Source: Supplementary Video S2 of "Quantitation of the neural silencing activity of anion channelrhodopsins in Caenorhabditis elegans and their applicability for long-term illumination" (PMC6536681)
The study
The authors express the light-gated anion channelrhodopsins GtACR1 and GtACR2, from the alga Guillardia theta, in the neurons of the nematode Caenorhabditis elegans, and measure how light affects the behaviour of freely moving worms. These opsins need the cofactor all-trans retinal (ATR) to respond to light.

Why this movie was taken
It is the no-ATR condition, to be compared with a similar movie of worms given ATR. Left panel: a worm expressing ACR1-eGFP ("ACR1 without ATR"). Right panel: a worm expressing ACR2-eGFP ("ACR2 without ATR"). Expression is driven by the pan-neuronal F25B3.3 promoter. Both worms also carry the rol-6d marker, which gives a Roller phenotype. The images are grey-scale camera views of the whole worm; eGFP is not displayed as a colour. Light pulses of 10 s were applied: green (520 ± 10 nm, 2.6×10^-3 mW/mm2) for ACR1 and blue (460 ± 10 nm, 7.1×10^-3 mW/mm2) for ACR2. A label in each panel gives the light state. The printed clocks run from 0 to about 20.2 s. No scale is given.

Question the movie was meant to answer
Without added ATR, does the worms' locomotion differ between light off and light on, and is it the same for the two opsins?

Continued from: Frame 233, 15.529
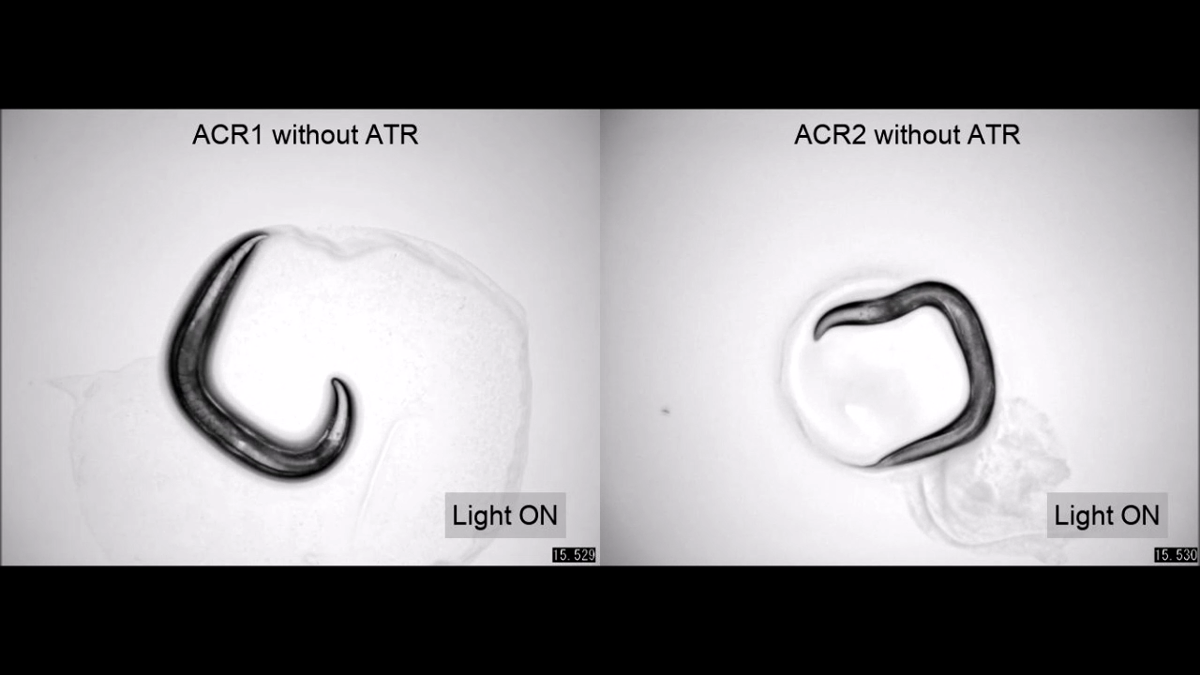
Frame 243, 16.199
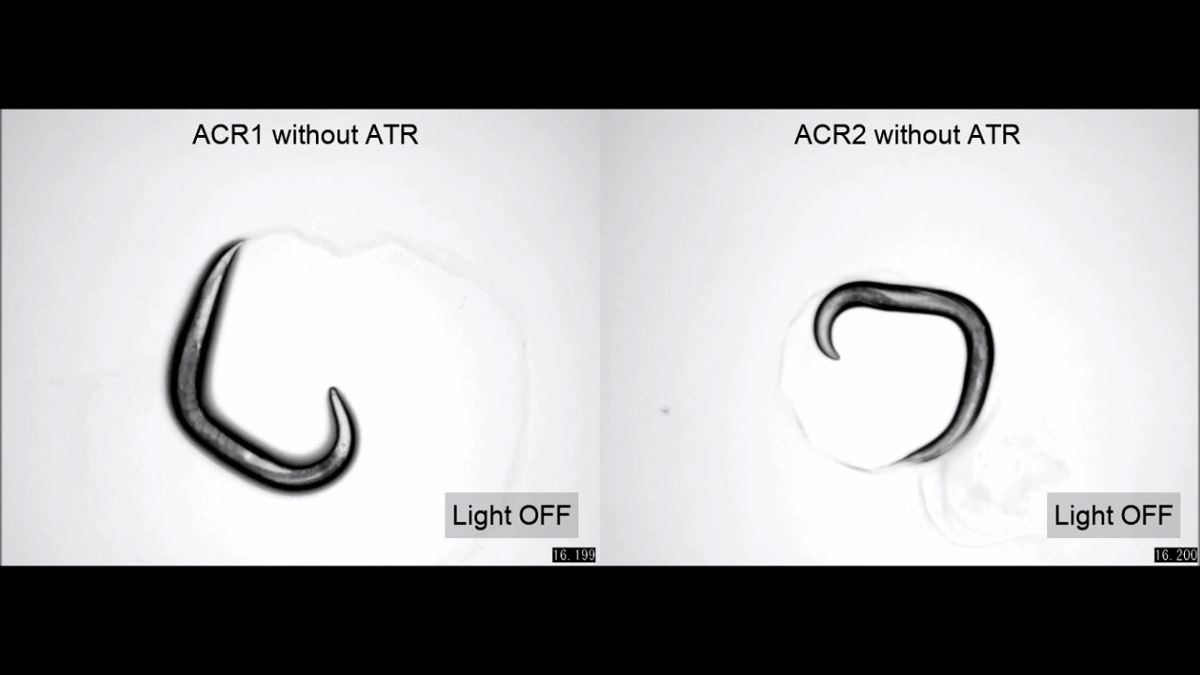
The ACR1 worm's forward circuit crosses the end of the pulse unchanged, whereas the ACR2 worm's body leaves its near-stop as the light goes off by 15.64 s. In the ACR1 worm, the posterior bend runs out toward the tail by about 15.98 s, the bend behind the head moves back to mid-body, and a new one forms behind the neck. The body thus nearly regains its starting shape in about 0.7 s, roughly one wave cycle, while the tail advances about a twelfth of a body length, so each wave still slips considerably. The pale strip beside the anterior intestine reappears under steady illumination, which supports body rolling.

The ACR2 worm's outward neck bend gives way to a deep inward curl, probably as head motor neurons switch sides. Its mid-body bend moves rearward again, its whole-body movement briefly reaches or exceeds the dark level near 16.2 s, and its tail slides on about as far as the ACR1 worm's. Closing of weakly active channels could give such a recovery: ATR-fed ACR2 worms start moving within a few tenths of a second of light-off. Chance is also plausible, because its two earlier near-stops ended while the light was still on. One light-off event cannot decide.

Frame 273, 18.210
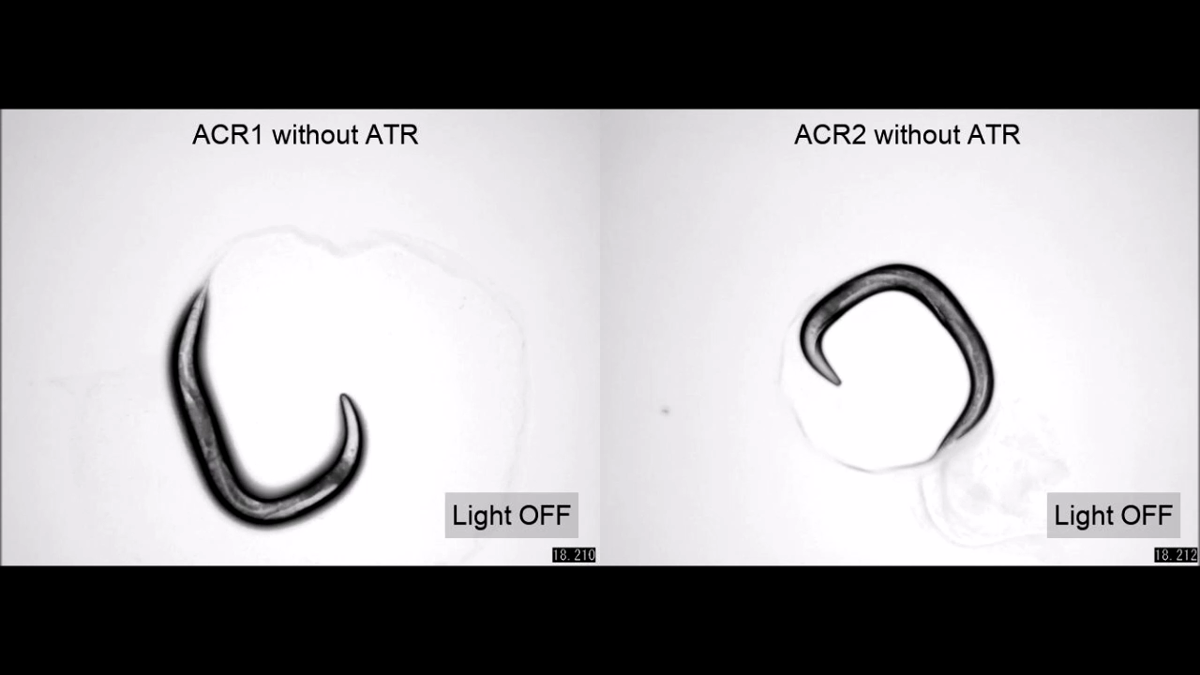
The two worms' forward circuits still differ in pace about 2.5 s after the light went off, and neither reverses. In the ACR1 worm, bends run out toward the tail and are replaced from behind the neck, with similar body shapes returning about every 0.7 s, matching the cycle seen before and at the end of the light. Its head extends fully by 16.53 s and curls deeply by 17.21 s, while the tail slides forward by about an eighth of a body length.

The ACR2 worm's burst at light-off does not last. Its tail advances mostly before 16.9 s, then creeps. Its body holds nearly the same shape from 16.87 to 17.21 s, apart from a head curl, and again from 17.54 to 17.88 s, before the anterior bend broadens rearward. Successive mid-body bends are about 2 s apart, as slow as or slower than in the pulse. Slow phases therefore do not need light to be on, which makes a spontaneous pause likelier for the slowings during the pulse. Since none occurred in the dark before the pulse, a lingering after-effect of light cannot be excluded from one animal.

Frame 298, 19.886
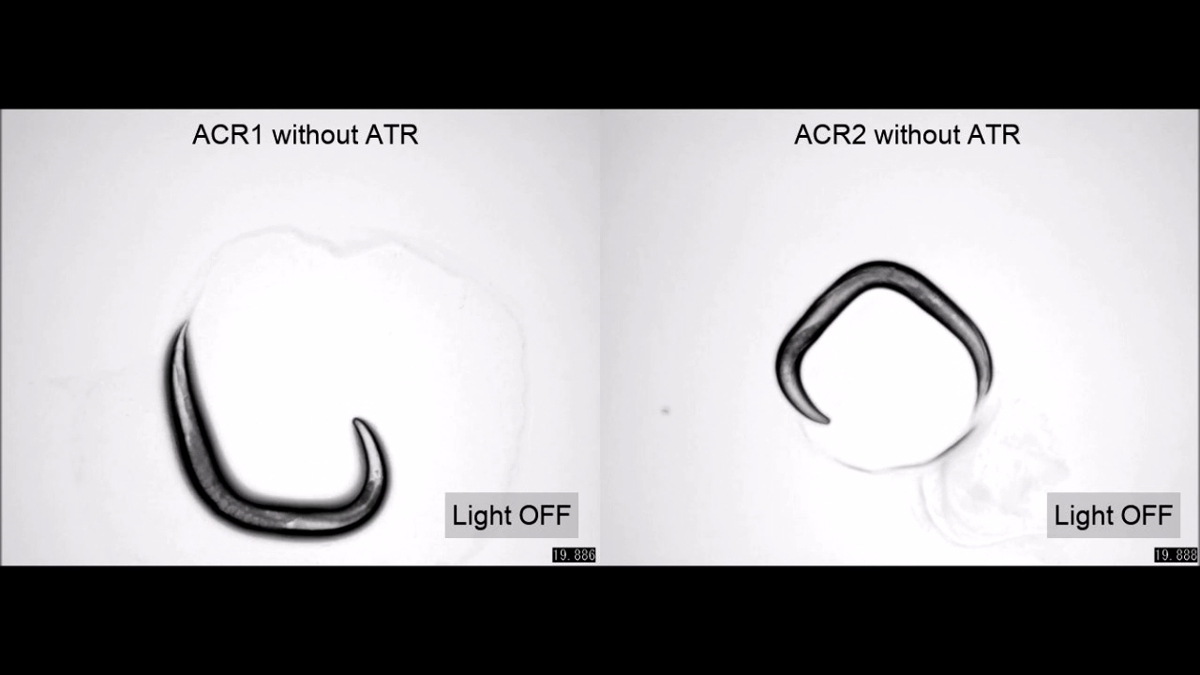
Both worms' forward circuits remain active about four seconds after the pulse, and the ACR2 worm's slow phase gives way to clear propulsion. Its head swings outward between 18.4 and 19.0 s, then curls inward again by 19.33 s, as expected if head motor neurons alternate sides. The bend behind that outward swing travels back to form the angular mid-body bend by 19.89 s, while the tail slides forward by roughly a sixth of a body length. The last two mid-body bends are about 1.3 s apart, close to the original dark cadence. This recovery fits a spontaneous slow phase, but also a light effect that wears off over a few seconds.

The ACR1 worm continues its wave train, with bends about 0.7 s apart as before the pulse, and its tail advances by about a tenth of a body length.

Across the recording so far, neither animal shows the rapid, complete arrest that ATR-fed worms show in the companion movie, and neither reverses. The ACR1 worm crawls at the same cadence before and after light. The ACR2 worm slowed from about 9.3 s, so for this animal a small or delayed effect of light cannot be excluded.

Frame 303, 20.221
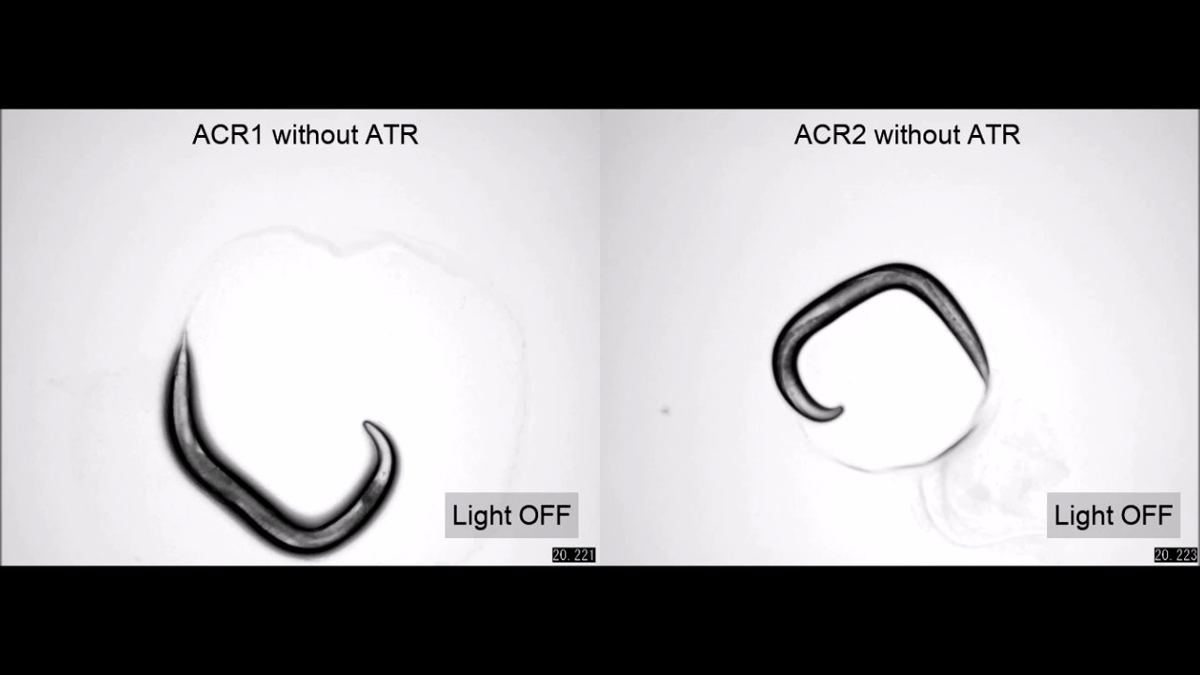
The forward circuit is still passing bends from head to tail in both worms as the recording ends, about 4.6 s after the light went off. In the ACR1 worm, the bend behind the neck and the bend farther back both shift tailward by roughly a sixth of a body length in a third of a second, while the head begins a new inward curl. The stretch between them stays nearly straight, which fits a wave whose outward phase is flattened by the Roller bias. Its tail advances far less than the bends travel, so much of this wave probably slips.

The ACR2 worm's mid-body bend also moves rearward, its head hooks further inward and its tail slides forward along the ring, so its recovery from the slow phase continues.

This movie therefore ends without visible light-dependent arrest for either opsin, as expected if both lack retinal. It supplies the baseline for the ATR comparison, but does not itself show that the channels work.

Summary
*C. elegans* crawls by passing body-wall muscle bends from head to tail: excitatory motor neurons contract one side while inhibitory ones relax the other. Here the rol-6d cuticle twist biases both worms into circling in the same sense. Retinal-bound ACR1 or ACR2 would be expected to open in light and probably silence these neurons; without added retinal they should stay mostly inactive.

In the dark (0 to about 5.5 s), both worms crawled forward, with bends about every 0.7 s (ACR1) and 1.0-1.3 s (ACR2). Neither was arrested or reversed during the pulse (about 5.5-15.6 s). The ACR1 worm coiled its head against its body by 12.2 s, opened the loop at about 13 s and resumed ordinary waves by 14.4 s. The ACR2 worm kept its pace for nearly four seconds of light, then its body wave slowed to one bend per 1.5-1.9 s, with near-stops at about 9.5-10.5, 12.7-13.3 and 14.6-15.6 s while its head went on sweeping. It sped up briefly at light-off, slowed again at about 16.9-17.9 s, recovered, and by 20.2 s had completed about one lap of its ring.

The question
Without added ATR, light does not stop locomotion for either opsin. In the companion movie, both ATR-fed worms are almost motionless within about 0.6 s of light, hold one bent posture through the pulse, and move again within a few tenths of a second of light-off. Nothing like this occurs here. The ACR1 worm's cadence is the same before and after the pulse (about 0.7 s), with a modest slowing and a coil in the middle. The ACR2 worm's wave slows, but only after a delay, and the slowing outlasts the light; its tail still moves round the ring at roughly 15-20° per second throughout, because each slower wave carries it farther.

The movie answers clearly for gross paralysis, but only partly for finer effects and for equality of the opsins. One worm per opsin and one pulse cannot separate spontaneous changes from small light effects, and wavelength and dose also differ. The ATR-fed worms show that the channels can work in such animals, but expression in these two worms is not shown.

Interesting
First, the ACR2 worm's body wave slowed from about 9.3 to 18 s while its head kept moving. This could be a spontaneous slow phase of the forward circuit. Its delay, the two near-stops that ended under light and its continuation in the dark favour that over opened channels, but the third near-stop ended at light-off and none came before the pulse, so trace retinal or a slow blue-light response remains possible; confidence is low to moderate. Measuring bend frequency in many worms, with and without the transgene, light and *lite-1*, would test this.

Second, the ACR1 worm's deep coil (about 11.9-13 s) occurred only in light. It could be an exaggerated Roller curl or a weak light response; I favour the curl, with low confidence because it happened once. Repeated pulses in rol-6d worms lacking the opsin, and in lite-1 mutants, would separate these.

Third, the ACR2 worm retraced its own ring, while the ACR1 worm followed a wider arc. The groove in the surface may guide the Roller, or the animals may simply differ in turning bias; confidence is low. Moving the same worms to fresh agar and measuring turning radius on and off old tracks would test this.

